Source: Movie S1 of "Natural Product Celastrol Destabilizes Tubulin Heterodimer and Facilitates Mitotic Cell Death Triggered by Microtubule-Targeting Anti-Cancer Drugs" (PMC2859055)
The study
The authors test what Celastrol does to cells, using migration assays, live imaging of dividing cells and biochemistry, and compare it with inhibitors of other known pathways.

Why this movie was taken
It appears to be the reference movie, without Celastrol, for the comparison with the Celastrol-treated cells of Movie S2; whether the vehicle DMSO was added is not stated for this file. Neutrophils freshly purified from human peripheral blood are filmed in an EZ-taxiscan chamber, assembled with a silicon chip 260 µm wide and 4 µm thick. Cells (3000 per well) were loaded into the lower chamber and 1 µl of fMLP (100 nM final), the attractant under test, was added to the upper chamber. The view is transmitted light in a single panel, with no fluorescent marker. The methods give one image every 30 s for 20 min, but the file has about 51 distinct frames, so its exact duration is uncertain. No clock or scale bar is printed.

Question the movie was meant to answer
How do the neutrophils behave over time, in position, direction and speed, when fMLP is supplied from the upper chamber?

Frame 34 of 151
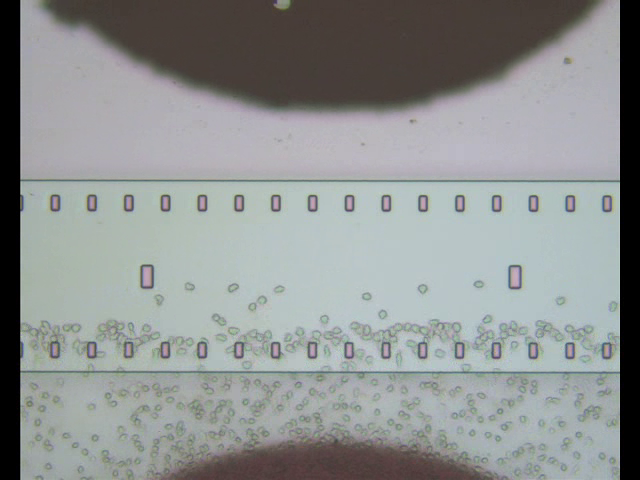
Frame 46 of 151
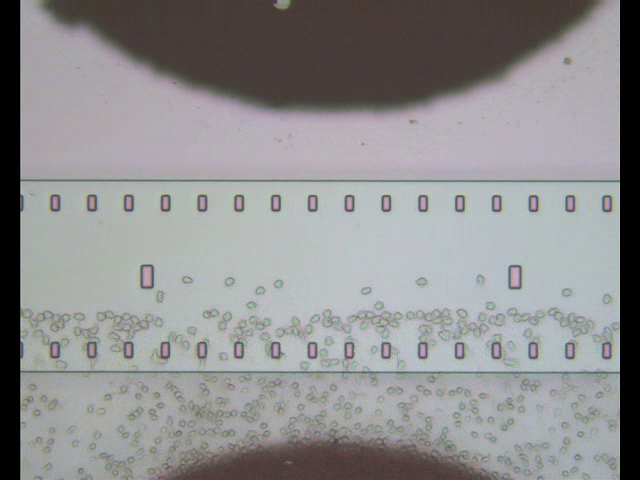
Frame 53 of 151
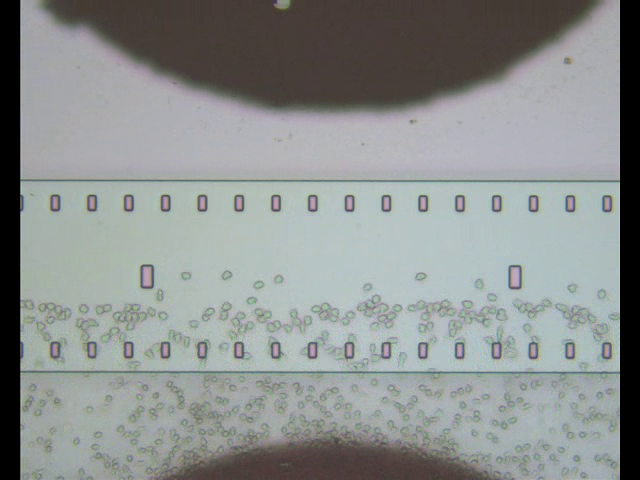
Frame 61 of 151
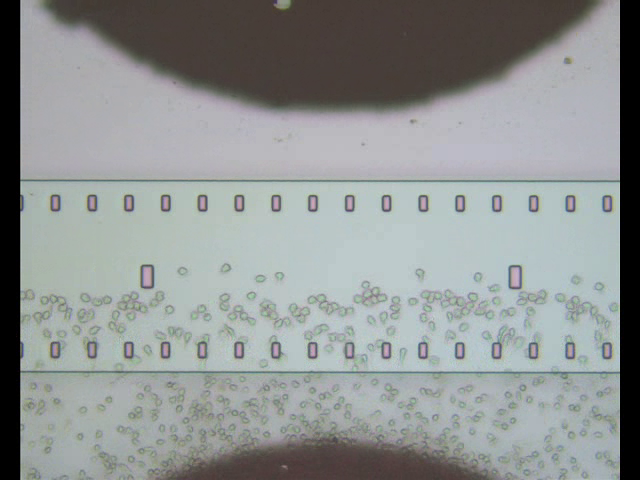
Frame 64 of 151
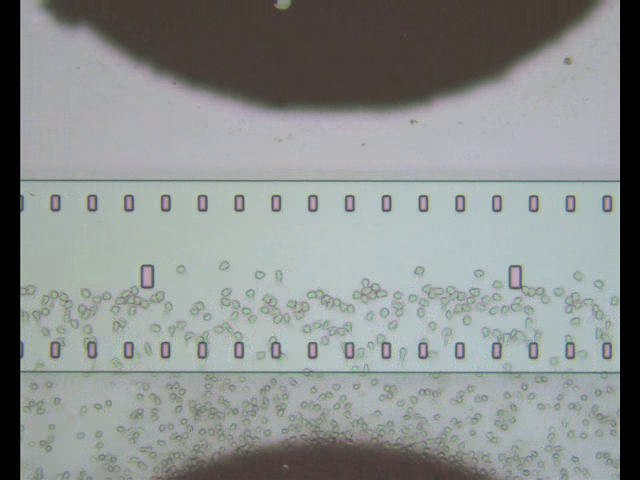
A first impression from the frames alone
Slow early leaders speed up as the dense band closes on them; a self-made gradient is possible. Seen: isolated leaders make about 4-6 µm/min while the band below moves at about 11 µm/min. They speed up over the period when the band approaches and absorbs them, and both groups then move alike. Established: neutrophils carry surface peptidases, including CD10, that can degrade fMLP, and attractant breakdown by dense cells can steepen a gradient at a moving front. Inference: the band might sharpen the gradient locally. That could link the steady front, the slow cells ahead of it, the stretched laggards behind it and the reservoir cells left behind. LTB4 from the band, recovery from desensitisation, or a gradient that is still settling could also explain the speed-up. Time and proximity are confounded here.

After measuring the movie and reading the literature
Early leading neutrophils are slow, then mostly overtaken
A few white blood cells that are ahead of the crowd when filming starts creep up at about half the speed of the crowd that follows; only 3 of 11 clearly speed up as it nears, and nothing measured shows that the crowd causes it.

The tests that would settle the proposed cause cannot be run on these files: sparse cells with fMLP, blocked peptidases or LTB4 receptors, or a measured gradient. What can be checked is movement, in one untreated movie and one Celastrol movie.

Neutrophils climb a thin terrace toward fMLP. Some are already ahead of the crowd at the first image, and the first reader saw them creep, then speed up as the band caught them. The file holds 41 images over 20 minutes, and on the 260 µm terrace the band's 11-13 µm/min fits the paper's mean of about 11.

The slow leaders are real. Eleven could be followed. At the same time and height, nine leaders moved at 6.0 µm/min and eight band tracks at 11.7. Drift and noise are far too small to explain this.

The rest weakens. Only 3 of 11 clearly sped up; three changed weakly and five did not, two of them nearly stopping as the band arrived. Leaders that stayed separate were still slower than the band at images 20-24 (8.2 against 12.6, five against fifteen tracks), although the last, smaller comparison was not significant.

Nor is there a simple common clock. At images 3-7 the edge cells above the lower posts moved at 3.0 µm/min, but cells just below them at 8.8, and seven newcomers at 9.1. So the cells ahead at the start were slow, and fast arrivals caught them. Some of these early cells had long tails and moved faster in the very first images, so they were not always slow.

Does the crowd speed leaders up? Some numbers lean that way: at images 11-15, leaders with more neighbours moved at 8.0 against 5.2. Compared with itself, though, no cell's speed clearly followed distance, neighbours or time; the intervals are wide and include zero. In the Celastrol movie, one leader rose from 2.8 to about 11 µm/min and left the others behind. Cells behind the front kept climbing at 8-9 µm/min, which a consumed gradient would not predict.

My reading, an inference at about even odds, is that early entrants differ in state or exposure history; Fig 1A shows such cells without fMLP too. Relay by LTB4 remains possible; blocking it slows the initial phase elsewhere (PMC8262914). Degradation of fMLP is less likely, since scavenging was not limiting in another device (PMC5507070).

The paper gives only means and end images. What is left is a modest description: a mean speed hides a slow vanguard that is mostly overtaken.

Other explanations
1. The band sharpens the gradient by degrading fMLP (about 8%). For: the 3 accelerating leaders had the flanking front 4-27 µm away; at images 11-15 leaders with 3-5 neighbours within 45 µm move at 8.0 against 5.2 with fewer, and 8.7 against 6.4 at images 15-20 (5-9 cells per group); front cells are more directed than trailing ones (vy/speed 0.88-0.91 against 0.71-0.81). Against: with per-cell offsets neither gap nor neighbours has a clear effect (gap SSE 1788 to 1785; neighbours 0.69 per sd, interval -0.95 to 1.26). These intervals are wide, so a modest effect is not excluded. H391 and L325 had the front within 15 µm yet stayed slow or stopped; the S2 leader accelerated with few neighbours; trailing cells still climb at 8.3-8.9 µm/min, unlike the undirected rear in PMC4794234; PMC5507070 found fMLP scavenging not limiting.
2. LTB4 or another relay from the band (about 15%). Same evidence for; relay toward fMLP is known. Against: two leaders nearly stop as the band arrives. Untested: receptor blocker.
3. A gradient or responsiveness still building up for all cells (about 15%). For: slow edge in S1 and S2 at first. Against: low cells and newcomers fast at the same time; scattered change points (images 5 to 23.5); elapsed time has no clear within-cell effect (0.55, -0.76 to 1.29).
4. Contact or crowding in the 4 µm slit (about 8%). For: A165 and L325 stall at the band. Against: others accelerate before contact.
5. Drift, timing or tracking error for the slow leaders (<3%); leaders and band differ in the same images.

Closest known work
Nearest, PMC8262914 (opened, passages): neutrophils toward fMLP; with LTB4 synthesis or exosome release inhibited, the cells are slower and less persistent in the initial phase. Same: slow initial phase toward fMLP, and EZ-Taxiscan used in the study. Differs: there it is drug-inhibited cells under agarose; here untreated leaders ahead of a faster band.
PMC5507070 (opened, passages): human neutrophils toward fMLP; recruitment follows temporal gradient change and LTB4 relay, fMLP scavenging not limiting. Same: cells, attractant, candidate mechanisms. Differs: reservoirs over 90 min, no leader-band comparison.
PMC4794234 (opened, passages): self-generated folate gradients in Dictyostelium, dense directed front, undirected rear. Same: dense front. Differs: uniform attractant there; here the source is external and the rear keeps climbing.
PMC9630475 (opened, passages): EZ-TAXIScan of human neutrophils to fMLF; no leader analysis in those passages.
PMC12403085 (abstract only): theory of mixed populations in self-generated gradients.
Left as new: only the description that untreated leaders present at the start are about half as fast as the band at equal time and height, and are mostly overtaken.

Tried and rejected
The first detector picked up compression noise and was replaced. Track D255 was lost at once. Front estimates contaminated by neighbouring leaders (negative gaps, A165 and E263) weaken the gap regression, so flanking front, neighbour counts, change points and matched comparisons were added. Pooled speed against gap looks convincing (about 7.9 near, 4.4 far) but not with per-cell offsets. A population-wide slow start, my first reading, was dropped after a check. H391 and K563 reappear in a check's 'non-leader' list and are not counted again. A check fitted 13 cells, including two added tracks of uncertain identity (e0, e1). Local cross-correlation before image 9 rests on 3-5 windows. Depth results near the lower posts are noisy (individual early tracks -3.4 to 16.7 µm/min). A check failed and was redone in 32. The S2 leader is one drug-treated cell. Needed and not possible here: sparse cells with fMLP, peptidase or LTB4-receptor inhibition, and a measured gradient.

